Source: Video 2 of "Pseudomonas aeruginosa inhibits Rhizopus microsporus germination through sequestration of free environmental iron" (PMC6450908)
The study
The authors grow resting spores of the fungus Rhizopus microsporus, a cause of mucormycosis, with bacteria found in wounds or with the filter-sterilised liquid those bacteria have grown in, and follow what the spores do.

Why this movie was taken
It is the treated half of a pair. Spores of a clinical isolate are kept in 50% Sabouraud (SAB) broth and 50% sterile supernatant from a Pseudomonas aeruginosa culture; no live bacteria are added. The companion movie (not shown here) has spores in 50% SAB and 50% fresh LB broth. Single panel, transmitted light in grey, no stain or fluorescent marker; 20x objective, inverted microscope, 37 °C. One image every 10 min; the clock printed at top left (apparently hours:minutes) runs from 00:50 to 11:00 over 62 frames. Printed scale bar 10 µm. The authors count a spore as germinated when its germ tube is as long as the spore's diameter.

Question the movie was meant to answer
How do the spores behave over time in the bacterial supernatant, in size, shape and any outgrowth?

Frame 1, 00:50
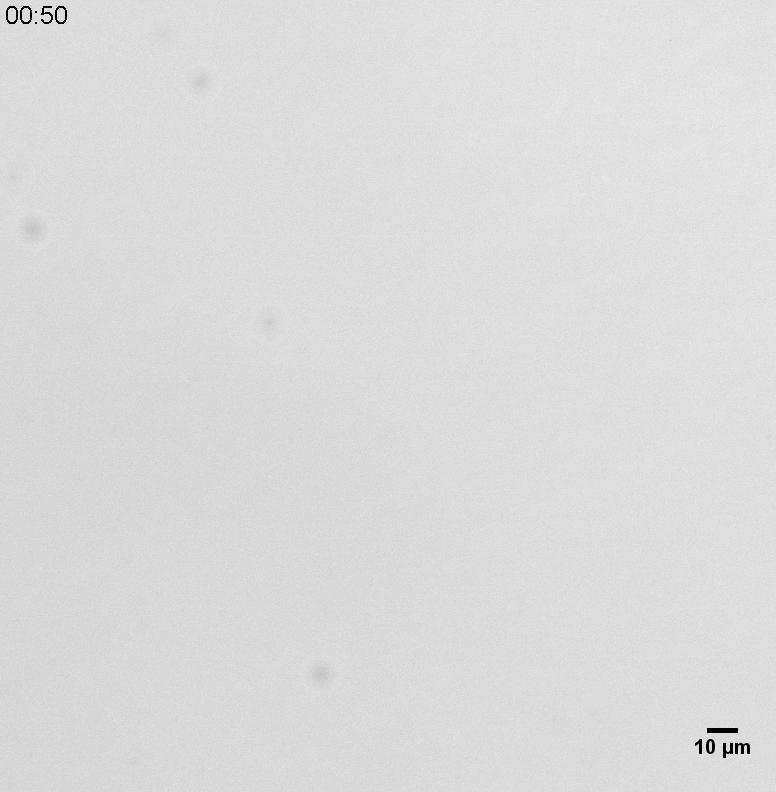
Rhizopus microsporus resting spores are dormant sporangiospores, each only a few micrometres across: dehydrated cytoplasm and stored reserves sealed in a tough wall. In other work with warm, rich medium, Rhizopus spores leave dormancy, swell evenly in all directions for some hours, then send out a germ tube that extends into a hypha (R. delemar, PMC6158513). Water uptake, new wall and then secretion focused on one site are thought to drive these steps. The switch matters in mucormycosis because hyphae, not resting spores, invade tissue and vessels.

Here SAB supplies the nutrients to germinate, while the P. aeruginosa supernatant adds whatever the bacteria secreted and lacks whatever they consumed. Secreted candidates include iron-binding siderophores, phenazines and quorum-sensing molecules. With no live bacteria present, any arrest must come from the conditioned liquid, and the stage at which spores stop or slow would hint at which step is affected.

At 00:50 no spore can be staged, because none is in focus in the field. The few faint, scattered smudges are too pale and blurred to count as spores; they are probably specks in the light path. No germ tube or hypha is visible, but an empty field says nothing yet about the population.

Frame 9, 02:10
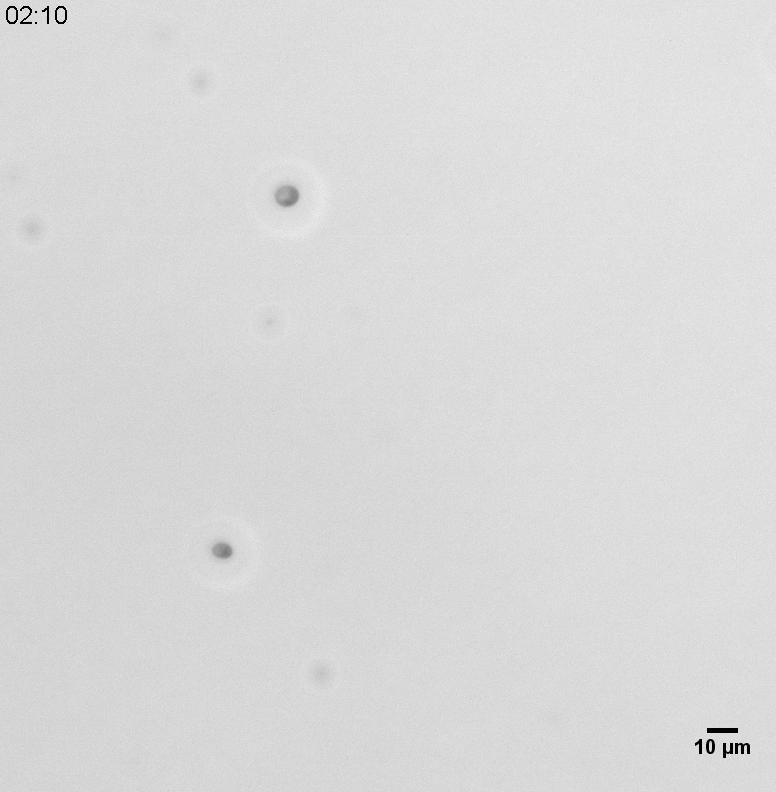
The spores are still ungerminated single cells, and what they mostly do over this interval is drift. Several sharp spores have entered the field since 01:00, and some have left again. Of the two now present, the smaller slows from about 20 to 5 µm per frame and turns its long axis as it goes, while the larger has barely moved since 01:40. Rhizopus sporangiospores have no flagella, so this is probably liquid flow and sedimentation, with the larger spore already resting on the floor of the well.

The larger spore is nearly round and just under 8 µm across; the smaller is oval, roughly 7 by 5.5 µm. The larger gains at most about 0.3 µm in 40 minutes and the oval one nothing clear, and neither has a bulge or germ tube. The larger spore may already have begun to swell, but spores vary in size and it has no earlier baseline here. At about two hours, absence of outgrowth does not yet show inhibition.

Faint smudges in the field stay fixed and blurred while real spores drift past, which fits specks in the light path.

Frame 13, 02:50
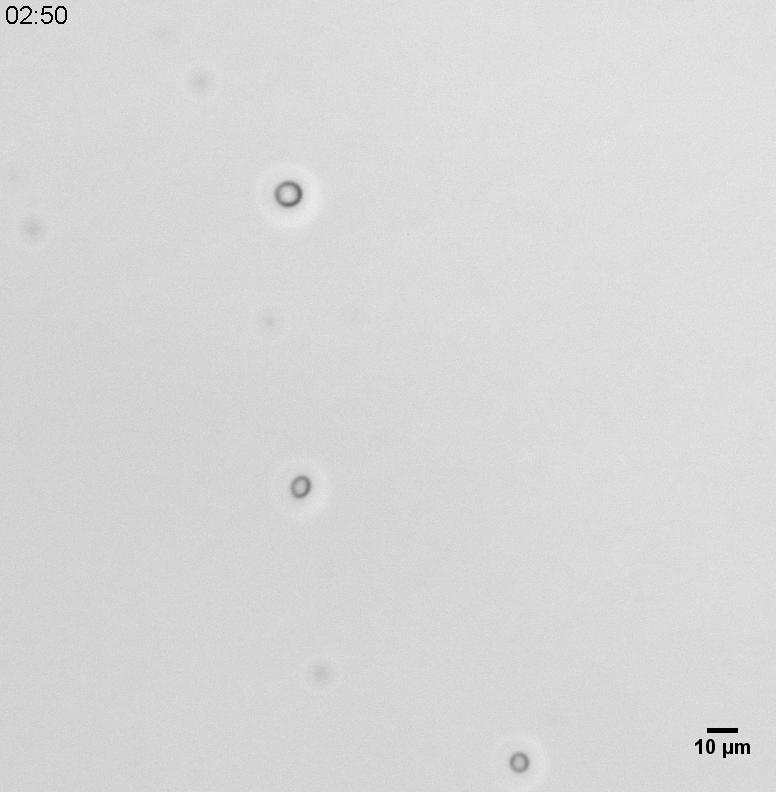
The spores are ungerminated but slow, even swelling now seems to be under way. All of them turned from dark discs to bright-centred rings together at 02:20, a change of focus that shifts the apparent edge, so only later frames can be compared. Within those, the fixed spore creeps from about 8.5 to 9 µm across and the oval one from about 6.9 to 7.3 µm mean width, each with a small gain in almost every frame. Such a steady trend in two spores is more likely uptake of water and wall expansion than measurement error. A nearly round spore that has drifted in is about 6.5 µm wide. No wall bulges to mark a germ tube site.

The oval spore is moving freely again, shifting about 10–14 µm per frame in changing directions while turning. It is therefore probably carried passively by liquid and not attached. The fixed spore stays almost in place, so it has probably stuck to the well floor and offers the better baseline for swelling.

Spores in the untreated companion have no outgrowth at this time either, so the lack of germ tubes is still normal lag.

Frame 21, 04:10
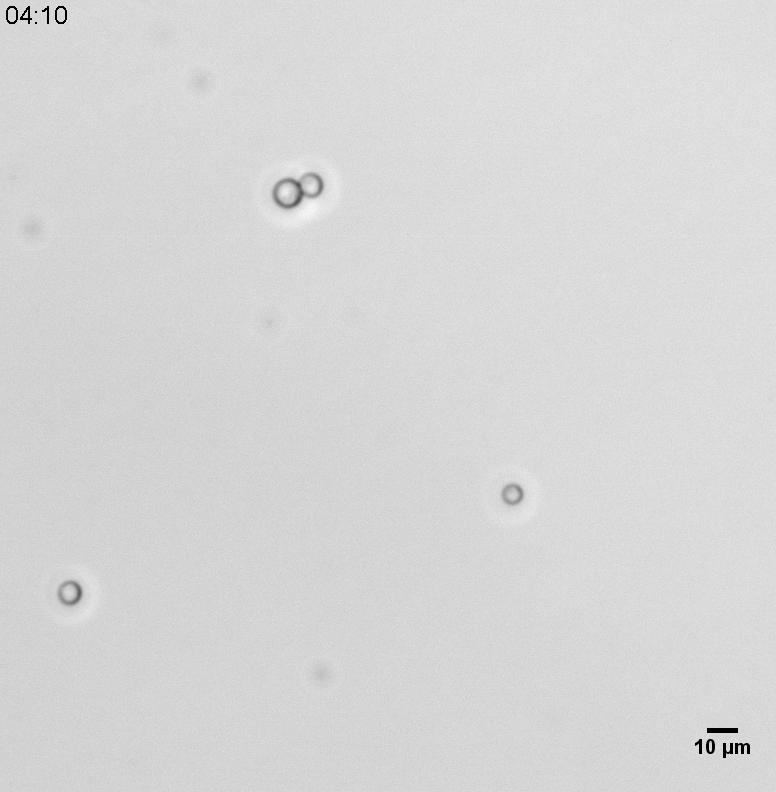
The spores are swelling evenly: the supernatant has not kept them dormant, but none has polarised. The fixed spore goes from about 9 to 10 µm across while keeping the same ring-like focus. The oval spore rounds up, from roughly 6.5 by 7.5 to about 8 µm; tumbling could make it look rounder, but would less easily explain its greater width. The smallest spore gains about 0.7 µm, to just over 7 µm, in small regular steps. A fourth spore, carried in from outside at 03:10, grows from about 7.5 to 8 µm.

Water uptake with wall loosening and new wall synthesis probably drives this. No wall shows a germ tube bulge. The pair at 04:10 is not budding: the oval spore drifted toward the fixed one over an hour and met it between 04:00 and 04:10. A single frame of contact, or overlap in depth, does not show sticking.

The other two drifters slow as well: the smallest moves only about 2–3 µm per frame after 03:50, from earlier steps of 10–25 µm. Probably the spores are settling on the floor as the liquid quietens.

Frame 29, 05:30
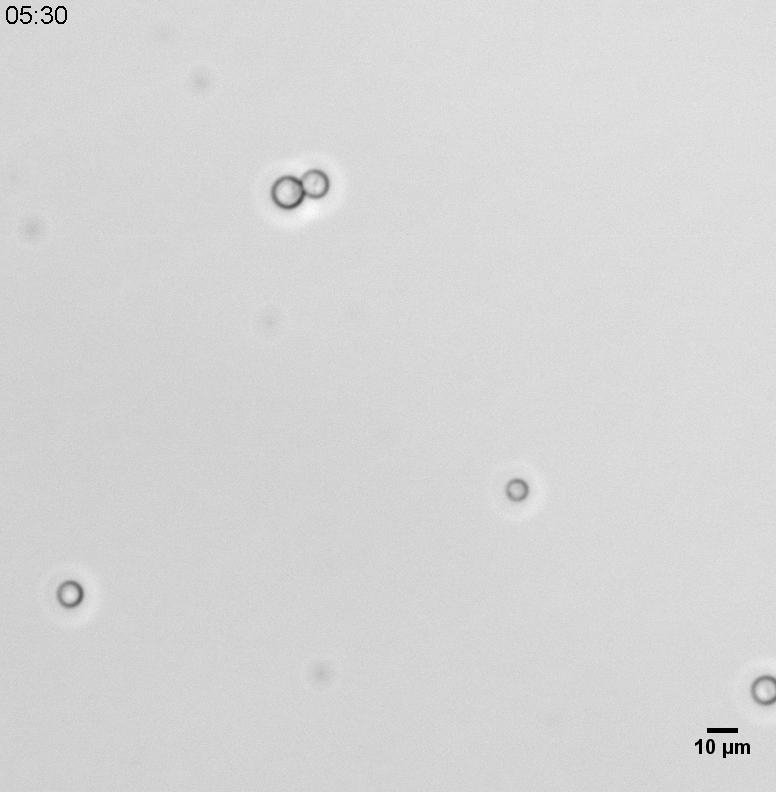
The spores are still in isotropic swelling, so the supernatant permits this step, but none in view has polarised. The larger spore of the pair widens from about 10 to 11 µm, and its partner from about 8 to just over 9 µm, roughly a third to a half more volume if both are spheres. The stationary lone spore gains about 0.8 µm, to 9 µm, a similar share of its volume, and the smallest only about 0.4 µm. Water entry and wall expansion are probably still spread over the whole surface, with no bulge to mark focused secretion.

The pair stays together with nearly the same orientation for 80 minutes, and their centres move apart by about 1 µm, as expected if two swelling cells push against each other. Adhesion is possible, but the lone spore also stays put touching nothing, and the smallest wanders only a few micrometres, so resting on the floor may be enough.

A round spore about 10 µm across drifts in from outside, with no visible germ tube. Most R. delemar spores in SAB germinate by 4–5 h (PMC6158513), and two of the four spores in the untreated companion are already bulging by 05:30, at 15–16 µm across. The treated spores lag, and are much smaller.

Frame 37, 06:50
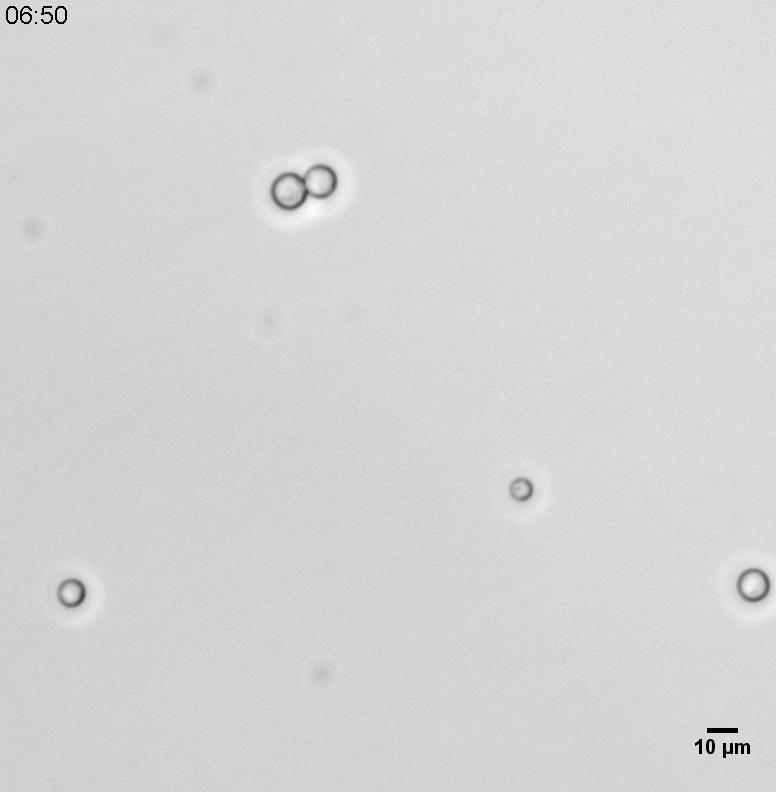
The spores are still swelling evenly, and none has switched to polarised growth: wall is being expanded all round, with no bulge marking focused secretion. The larger spore of the pair goes from about 11 to 12 µm across, and its partner from just over 9 to about 11 µm, with roughly a third and half or more added volume. Their centres move apart by about another 1.5 µm while contact holds, so each is probably pushing on the other.

Swelling differs between spores. The stationary lone spore gains about 0.5 µm, to 9.5 µm, and the smallest about 0.2 µm, to just under 8 µm, so they probably left dormancy later or more weakly. The smallest still wanders only a few micrometres, suggesting it is loosely held, while the round newcomer, now about 11 µm, is carried passively tens of micrometres.

In the untreated companion every visible spore has begun to bulge or carries a germ tube by 06:50, so these spores are late. The companion's spores started to bulge only at about 15–16 µm across, however, after widening by 2 µm or more per hour against 0.8–1.1 µm here for the pair. Slow swelling could therefore account for the delay without a separate block at polarisation.

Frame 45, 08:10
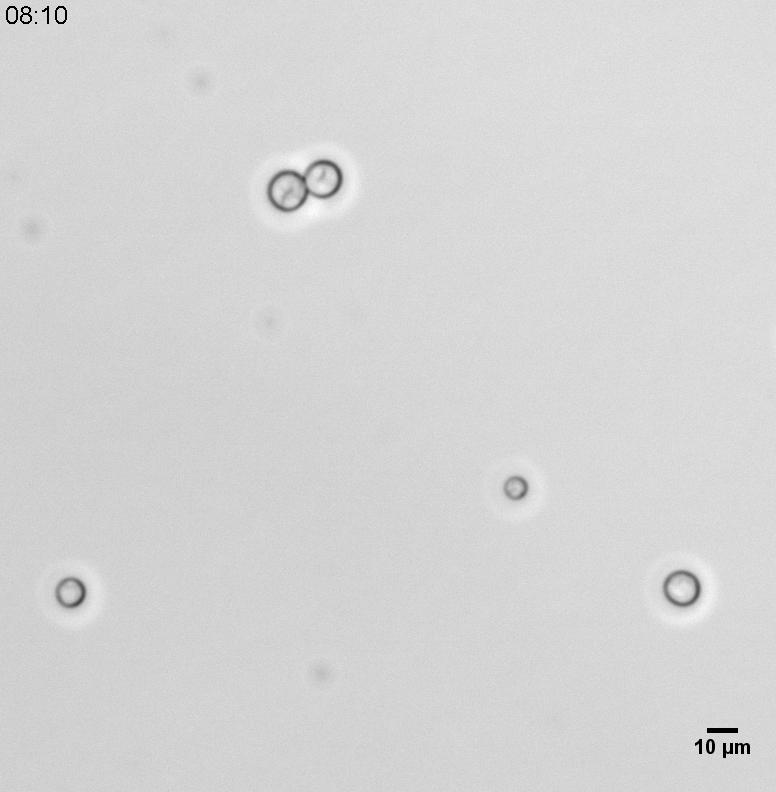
The spores keep growing evenly without polarising. The larger spore of the pair goes from about 12 to 13 µm, its partner from 11 to about 12.5 µm and the drifting newcomer from about 11 to just over 12 µm, each adding roughly a third to a half in volume. Steady enlargement over hours suggests continued metabolism and wall building, since simple rehydration should have levelled off. The pair's centres separate by about another 1.5 µm while contact holds.

Dark internal bodies now show in the pair and, intermittently, in the newcomer, changing position or shape between frames. They are probably vacuoles or reserve bodies being remodelled in active cytoplasm, though turning and focus contribute and nothing is labelled. The newcomer looks slightly oval as it turns, but its outline stays smooth, without a bulge.

The stationary lone spore gains about 0.7 µm, to just over 10 µm, and the smallest only about 0.2 µm, to 8 µm. Even the most swollen spores lack a germ tube past eight hours, when the untreated companion has long branching germ tubes. They are also still below the 15–16 µm at which those spores began to bulge, so the slowed step that can be seen so far is swelling itself.

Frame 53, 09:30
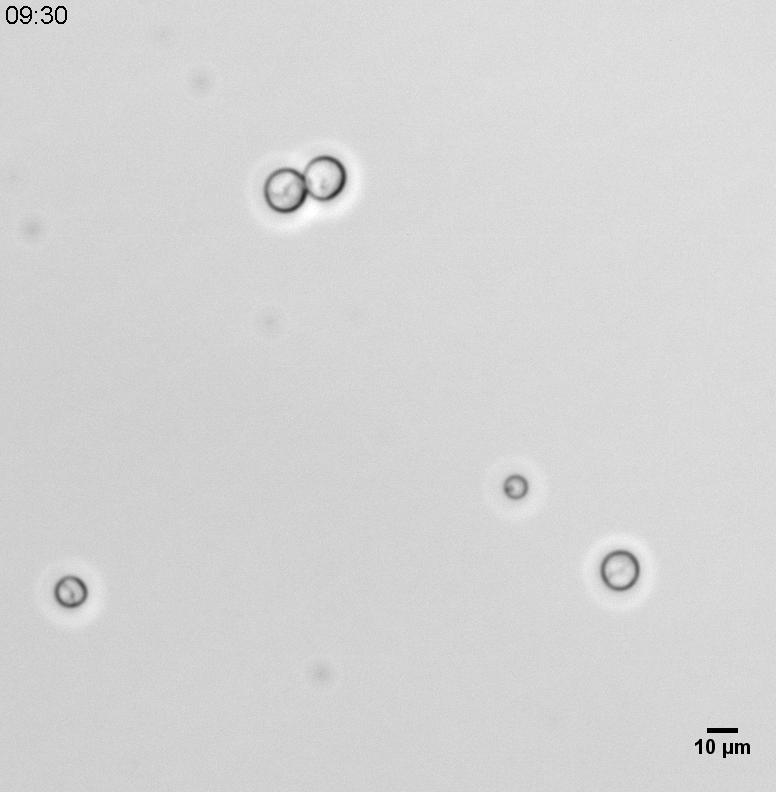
The swollen spores are still adding volume and have no germ tube, even at nine and a half hours. The pair's second spore gains most, from about 12.5 to 14 µm, matching its neighbour, which goes from about 13 to 14 µm. Unequal growth within a touching pair suggests that each spore follows its own schedule in the same liquid. Contact persists as their centres move apart by about 1 µm. The faster spore is also becoming very slightly out of round, its free wall on one side standing 3–4% beyond a circle; that is too little to call a bulge.

The stationary lone spore goes from just over 10 to about 10.8 µm, and dark internal bodies now show in it repeatedly. It is therefore probably metabolically active and running late, rather than dormant. The smallest gains about 0.3 µm, to near 8.5 µm, and a dark spot shifts inside it, through turning, focus or organelle movement.

The drifting spore, carried about 20 µm inward, looks oval at 09:20 and rounder at 09:30. That fits a slightly elongated cell turning, and its smooth wall shows no germ tube bulge. Wall expansion continues, but no spore has yet clearly reached the size at which the companion's spores polarised, so a specific hold at polarisation is not shown.

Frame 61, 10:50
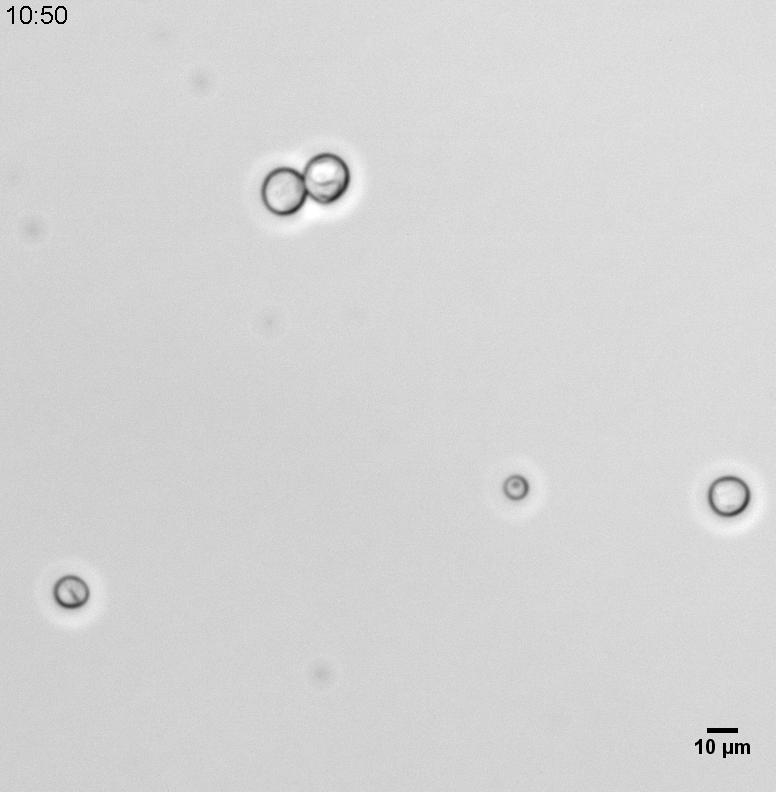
The swollen spores are still expanding, and two are no longer growing quite evenly, though none has a germ tube. Each spore of the pair goes from about 14 to 15 µm or slightly more, adding roughly a quarter in volume, and their centres move apart by about 1 µm without breaking contact. The faster of the two becomes faintly egg-shaped, with one side of its free wall about 5% beyond a circle and always at the same place. The lone spore, touching nothing, also lengthens along one fixed axis as it grows from about 10.8 to 11.6 µm. This could be the first slow bias of wall growth toward a pole or merely uneven swelling; in the untreated companion a spore passes from 5 to 15% in half an hour, while here the bias creeps.

A pale area bounded by a dark curved band inside the faster spore is probably a vacuole pressing against cytoplasm. The drifter reaches about 14 µm; it is carried about 40 µm until 10:10, then shifts only a few micrometres, perhaps catching on the floor. The smallest is near 8.5 µm.

Since 02:50 the fixed spore has gained four- to fivefold in volume, but swelling does not rule out a missing nutrient: R. delemar swells on glucose alone yet makes germ tubes only with amino and organic acids too, and far fewer at neutral than acid pH (PMC4784744). Siderophores limiting iron remain another possible cause; adding iron back would test that.

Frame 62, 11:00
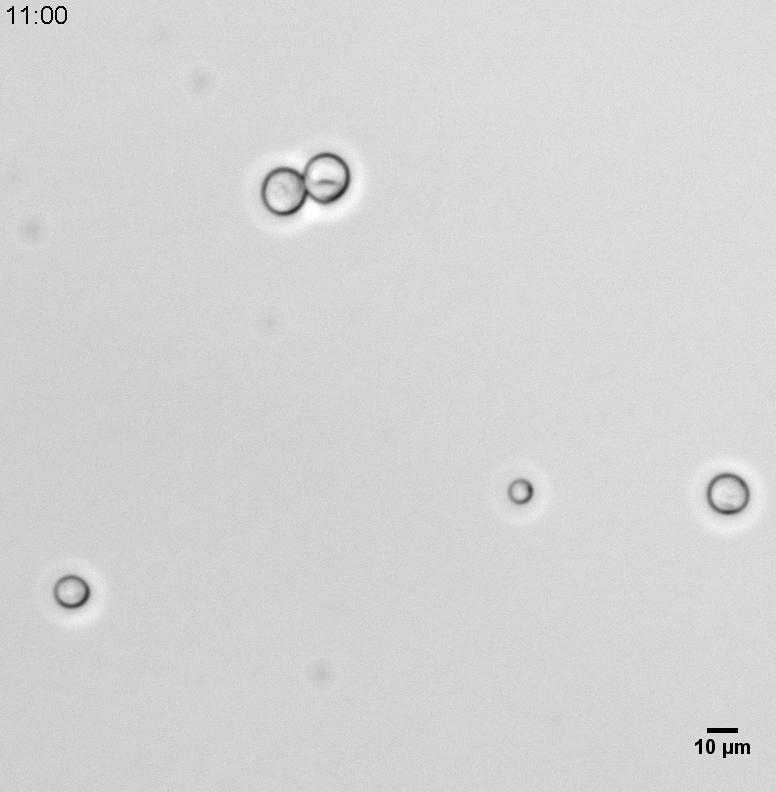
The movie ends with all five visible spores ungerminated at 11 hours: no wall has a germ tube, and little enlargement can be measured in these last 10 minutes. The pair remains in contact at about 15 µm or slightly more each. The faint egg shape of one partner and the slight lengthening of the lone spore persist. In the same partner the dark curved band continues in altered form, as expected if a vacuole and cytoplasm are still shifting. The lone spore's dark internal streak disappears and the smallest spore's dark spot gives way to a dark edge; organelle movement or turning could explain either. The smallest spore moves about 2 µm and the drifter about 1 µm, so both may be only loosely held.

The untreated companion has crossing hyphae throughout its field at this time, which ties the failure here to the supernatant, within one field of each. Its spores began to bulge at about 15–16 µm, a size that only the pair has now reached, while the drifter, the lone spore and the smallest, near 8.5 µm, have not. The plainest effect is therefore slowed swelling; whether polarisation is also held back, and whether the delay is lasting, remains open. Moving spores to fresh medium would test reversibility and viability.

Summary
*Rhizopus* sporangiospores germinate in two steps: they swell evenly while building wall, then polarise so that a germ tube emerges. Here the first step ran slowly and no germ tube ever appeared. At 00:50 no spore was in focus. By 02:50 three ungerminated spores were in view, some carried passively by liquid, and slow swelling had probably begun. From about 04:10 to 10:50 the fixed spore of the touching pair went from roughly 10 to 15 µm across, and its partner, once a smaller oval, from about 8 to slightly over 15 µm. A drifting newcomer grew from about 10 µm at 05:30 to 14 µm. The lone spore rose from 8 to 11.6 µm, and the smallest crept from 6.5 µm at 02:50 to 8.5 µm. Shifting dark internal bodies, clear from about 07:00, and hours of enlargement suggest active metabolism. By the end one of the pair and the lone spore were faintly egg-shaped, perhaps a first slow bias of wall growth. In the untreated companion, spores widened two to three times faster than the pair, began to bulge between about 04:30 and 06:50 at roughly 15–16 µm, and made a field of hyphae by 11:00. The supernatant therefore slows swelling; a separate hold at polarisation is not established, and the active ingredient cannot be identified here.

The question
In the supernatant, spores swell evenly and slowly, to different extents, stay round or slightly oval, and make no germ tube by 11:00. The movie answers this clearly for the five spores seen late on: 02:50, 06:50, 09:30 and 11:00 show the pair enlarging, and 11:00 shows no outgrowth on any spore. It answers only partly for the population, because few spores are visible, some drift in late and the first hours lack a baseline. Set beside the companion, it ties the slow swelling and missing germ tubes to the supernatant, with one field of each. It does not show whether the arrest is permanent; that needs transfer to fresh medium.

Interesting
1. The fixed spore's diameter rises almost steadily, about 0.75 µm per hour from 02:50 to 10:50, whereas a companion spore widens at about 2.2 µm per hour near 03:00 and 3 µm per hour near 04:30. Untreated swelling thus speeds up, as if growth builds on itself, while treated swelling does not. A limited resource such as iron could hold the rate flat, which is a guess. Confidence is moderate, since few spores were measured. Volume tracking in many spores, with iron or amino acids added back and pH controlled, would test it.

2. Spores in the same liquid swell very differently: the oval partner gains roughly tenfold in volume from 02:50 to 11:00, while the smallest only about doubles, adding about a third after 05:30. Differences in reserves, nuclear number, dormancy depth or viability could explain this. The difference is fairly certain, its cause is not. Tracking individual spores with viability and nuclear dyes would help.

3. The largest spores reach the companion's bulging size only in the last hour or so, just as one of the pair turns faintly egg-shaped. If polarisation waits for a size, germ tubes might simply have followed later; if it is blocked, the spores would have gone on swelling. The coincidence is suggestive only, since the shape bias is about 5% and uneven swelling could cause it. Filming to 24 hours, with a marker of wall synthesis or actin, would decide.

